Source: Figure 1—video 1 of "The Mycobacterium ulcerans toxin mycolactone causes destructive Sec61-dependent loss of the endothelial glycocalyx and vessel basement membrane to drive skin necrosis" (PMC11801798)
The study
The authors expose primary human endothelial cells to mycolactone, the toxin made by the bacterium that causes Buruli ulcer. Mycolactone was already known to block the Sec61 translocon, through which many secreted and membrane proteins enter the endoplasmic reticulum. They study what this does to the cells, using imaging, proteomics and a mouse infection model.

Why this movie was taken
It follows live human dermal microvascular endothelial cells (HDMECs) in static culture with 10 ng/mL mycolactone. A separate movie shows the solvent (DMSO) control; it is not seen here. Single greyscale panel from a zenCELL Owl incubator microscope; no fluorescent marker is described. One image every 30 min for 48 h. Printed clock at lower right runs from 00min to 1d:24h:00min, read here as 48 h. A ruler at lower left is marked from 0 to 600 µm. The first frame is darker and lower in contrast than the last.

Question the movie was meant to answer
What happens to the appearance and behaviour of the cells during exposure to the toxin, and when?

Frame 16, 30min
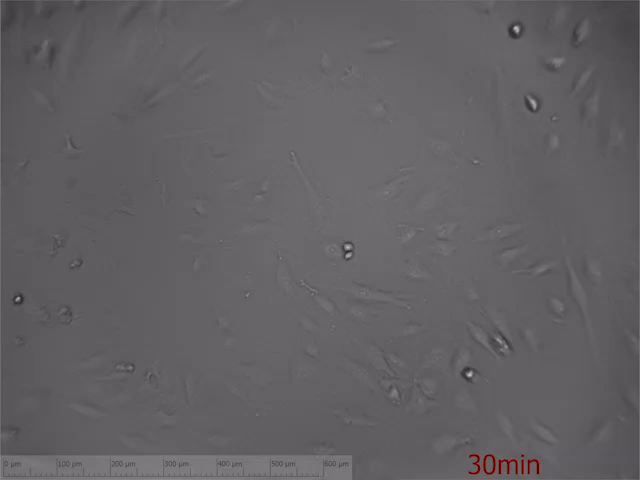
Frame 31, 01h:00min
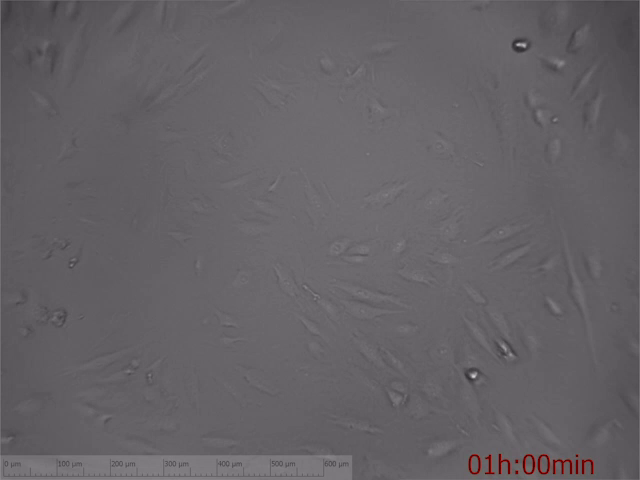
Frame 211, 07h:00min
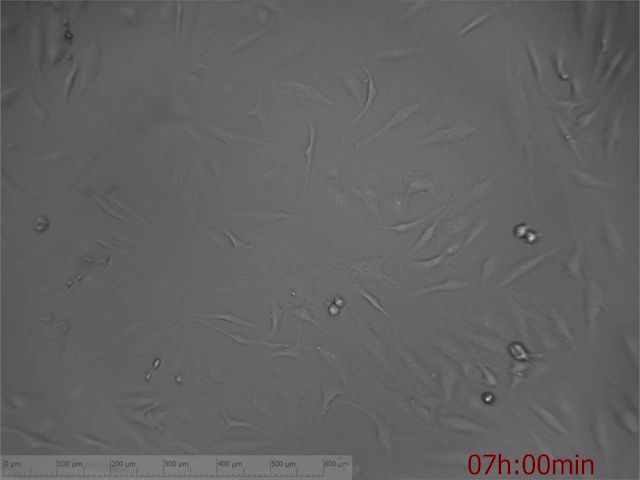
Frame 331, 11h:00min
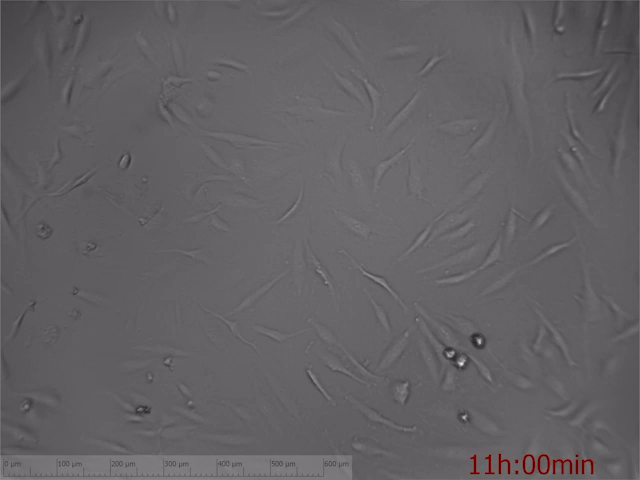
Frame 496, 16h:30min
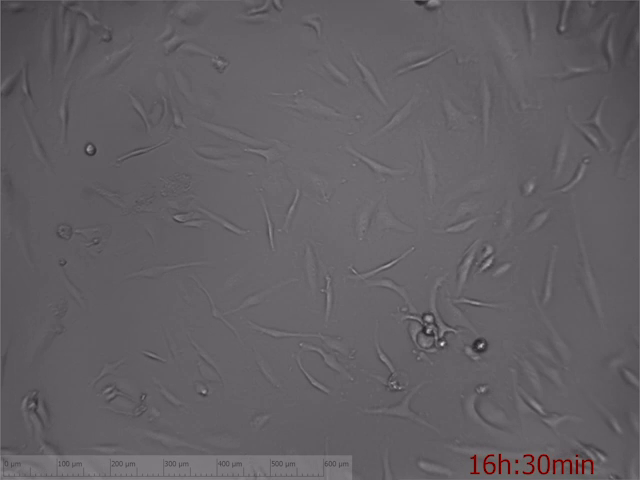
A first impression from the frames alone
One cell seems to carry a small refractile bead at one pole for about 32 h, and its body pivots around that pole. Seen: a bead only a few µm wide recurs at nearly the same place from about 30 min and sits on or at the tip of a spindle cell from 4 h through 31-33 h. From about 15 to 26 h the body lies on one side of the bead; by 28.5-30 h a body extends from it the opposite way, toward the forming hub. The bead shifts by only some tens of µm overall. Inference: the bead marks a stable anchored pole, so this cell barely migrates and swings its free end toward the hub. The bead could be a midbody remnant, a retained particle, or a fixed speck successive cells use. Not described in my notes.

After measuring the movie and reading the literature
A bright speck riding on one cell
A tiny bright speck stays with what looks like one toxin-treated blood-vessel cell for about 31 hours, but it changes place on the cell and later moves with it, so it is most simply debris stuck to a slow cell; what it is was not tested.

Two tests come first because they limit every conclusion. The bead's identity, and any adhesion under it, cannot be tested in an unlabelled movie. And the comparison with bead-free cells, run like for like, does not settle the matter: the beaded cell is among the stiller cells, though not unique. This is one bead on what looks like one cell.

The first reader saw a bead stay with an endothelial cell for about 32 h and proposed an anchored pole about which the cell turns. The bead is real: it is present in 67 of 67 images from 0.5 to 33.5 h, about 6-9 µm across, with about 30 positions hand-seeded. The stage jumps once at 1.5-2 h and then drifts about 2 px. From 2 h the bead is on or against a spindle cell, very probably the same one, though touching cells leave doubt at 12-14.5, 26-27.5 and 31-33 h.

It is not at one pole throughout. It lies over the middle at about 4-10 h, at an end at 14.5-25.5 h, beside a bend at 26 h, at an end again at 27.5-30.5 h, then along the body. It is almost still at 15-24.5 h (6 µm net), which favours the anchor for that window. But it jumps 35 µm at 14-14.5 h and travels 61 µm between 25 and 29 h, so it is attached to the cell, not to the plastic. Another bead did stay on bare plastic for 14 h after its cell left, so the two cases can be told apart.

The turning is half right. The body rotates slowly by about 75° from 14.5 to 26 h, then changes by a similar angle in 30 min. That fast step is not a swing: one arm shortens and another lengthens while the bead moves.

Over 17-24.5 h the beaded cell's body has a range of 25 µm; 4 of 20 other tracked objects do as little or less, and the median is 43 µm. A bead-free neighbour is about as still by net displacement over 15-24.5 h (9 against 6 µm) but covers a wider range. Stillness therefore needs no bead, but the data do not exclude a temporary sticky pole.

In the DMSO control one speck moved about 72 µm beside a spindle cell. The HUVEC movie is poorly comparable.

The best reading, inferred, is debris stuck to or taken up by one slow cell. Carriage of bound particles, persistence of midbodies, and reversal of elongated endothelial cells are in print. The passages and figures consulted in the source paper do not mention the bead. The finding is ordinary.

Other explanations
1. Midbody remnant on or in the cell: about 10%. For: persistence; retained midbodies are known. Against: core of about 6-9 µm is large (though near the blur limit); no division seen to produce it. Untested: MKLP1/CEP55 label.
2. Bead fixed to the plastic, cells passing: about 2%. Against: range 96 µm with about 2 px stage drift. Positive control: another bead at (194-196,366) sat on a cell at 24-29 h and stayed on bare plastic from 30 to 44 h after the cell left.
3. The cell's own rounded tip or retraction bulb: about 8%. For: a similar-looking tip at (562,28) stays within 11 µm over 9-31.5 h. Against: the bead is off to one side with a dark crescent, and is at mid-body early on.
4. Long-lived adhesion at the bead: about 5%. For: 6 µm net over 15-24.5 h; the stiller quarter of cells; the (562,28) tip also shows a tip can stay put. Against: this bead travels before and after, and 4 of 20 other tracked objects are as still.
5. Different cells in succession or hand-over at 26-27.5 h: about 20%; overlaps with the debris reading.

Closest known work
Nearest opened: PMC5299216 (passages): particles bound to a cell's surface couple to actin and are transported rearward. Same: a cell carries a particle. Differs: trap-placed bead on a fibroblast lamellipodium, short times, no toxin.
PMC9626447 (passages): endothelial cells on line patterns include very elongated 'undecided' cells that change polarity with minimal net migration. Same: elongated, slow, reversing. Differs: 15 µm lines, no toxin, no particle.
PMC6639393 (passages): extracellular midbodies taken up by HeLa cells; 57% of 14 still seen at 16 h. Same: a persisting small body. Differs: labelled, and no anchored pole in the passages read.
PMC11801798 (passages, figures): same movie; no bead.
PMC7994562, PMC12528690, PMC4490561: search entries only.
Left as new: only this single example of a speck staying about 31 h with one Sec61-inhibited cell, which teaches no new principle.

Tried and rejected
Plastic-fixed speck: rejected by drift-corrected tracking, with a truly fixed speck as positive control. Frame repeats: one image per 15-frame block used. Automatic spot tracking failed at 23-26 and 31-34 h. Threshold segmentation of the neighbour swapped cells at 19.5 h; discarded. The '45 µm for the beaded cell versus 4 µm for the neighbour' contrast is withdrawn as decisive: the bead patch slid onto the body, and like-for-like windows show no clear difference. Tracking of the neighbour depends on the starting point (net 13 or 25, range 33 or 43 µm over 17-24.5 h). The cell comparison follows bodies, not poles, and includes some flat or edge-of-field cells and at least one carrying debris. Body-direction bins before 14 h are unreliable because neighbours touch. HUVEC analysis gave no output at first; rerun in a check, but the fixed threshold picks up structures inside cells there.

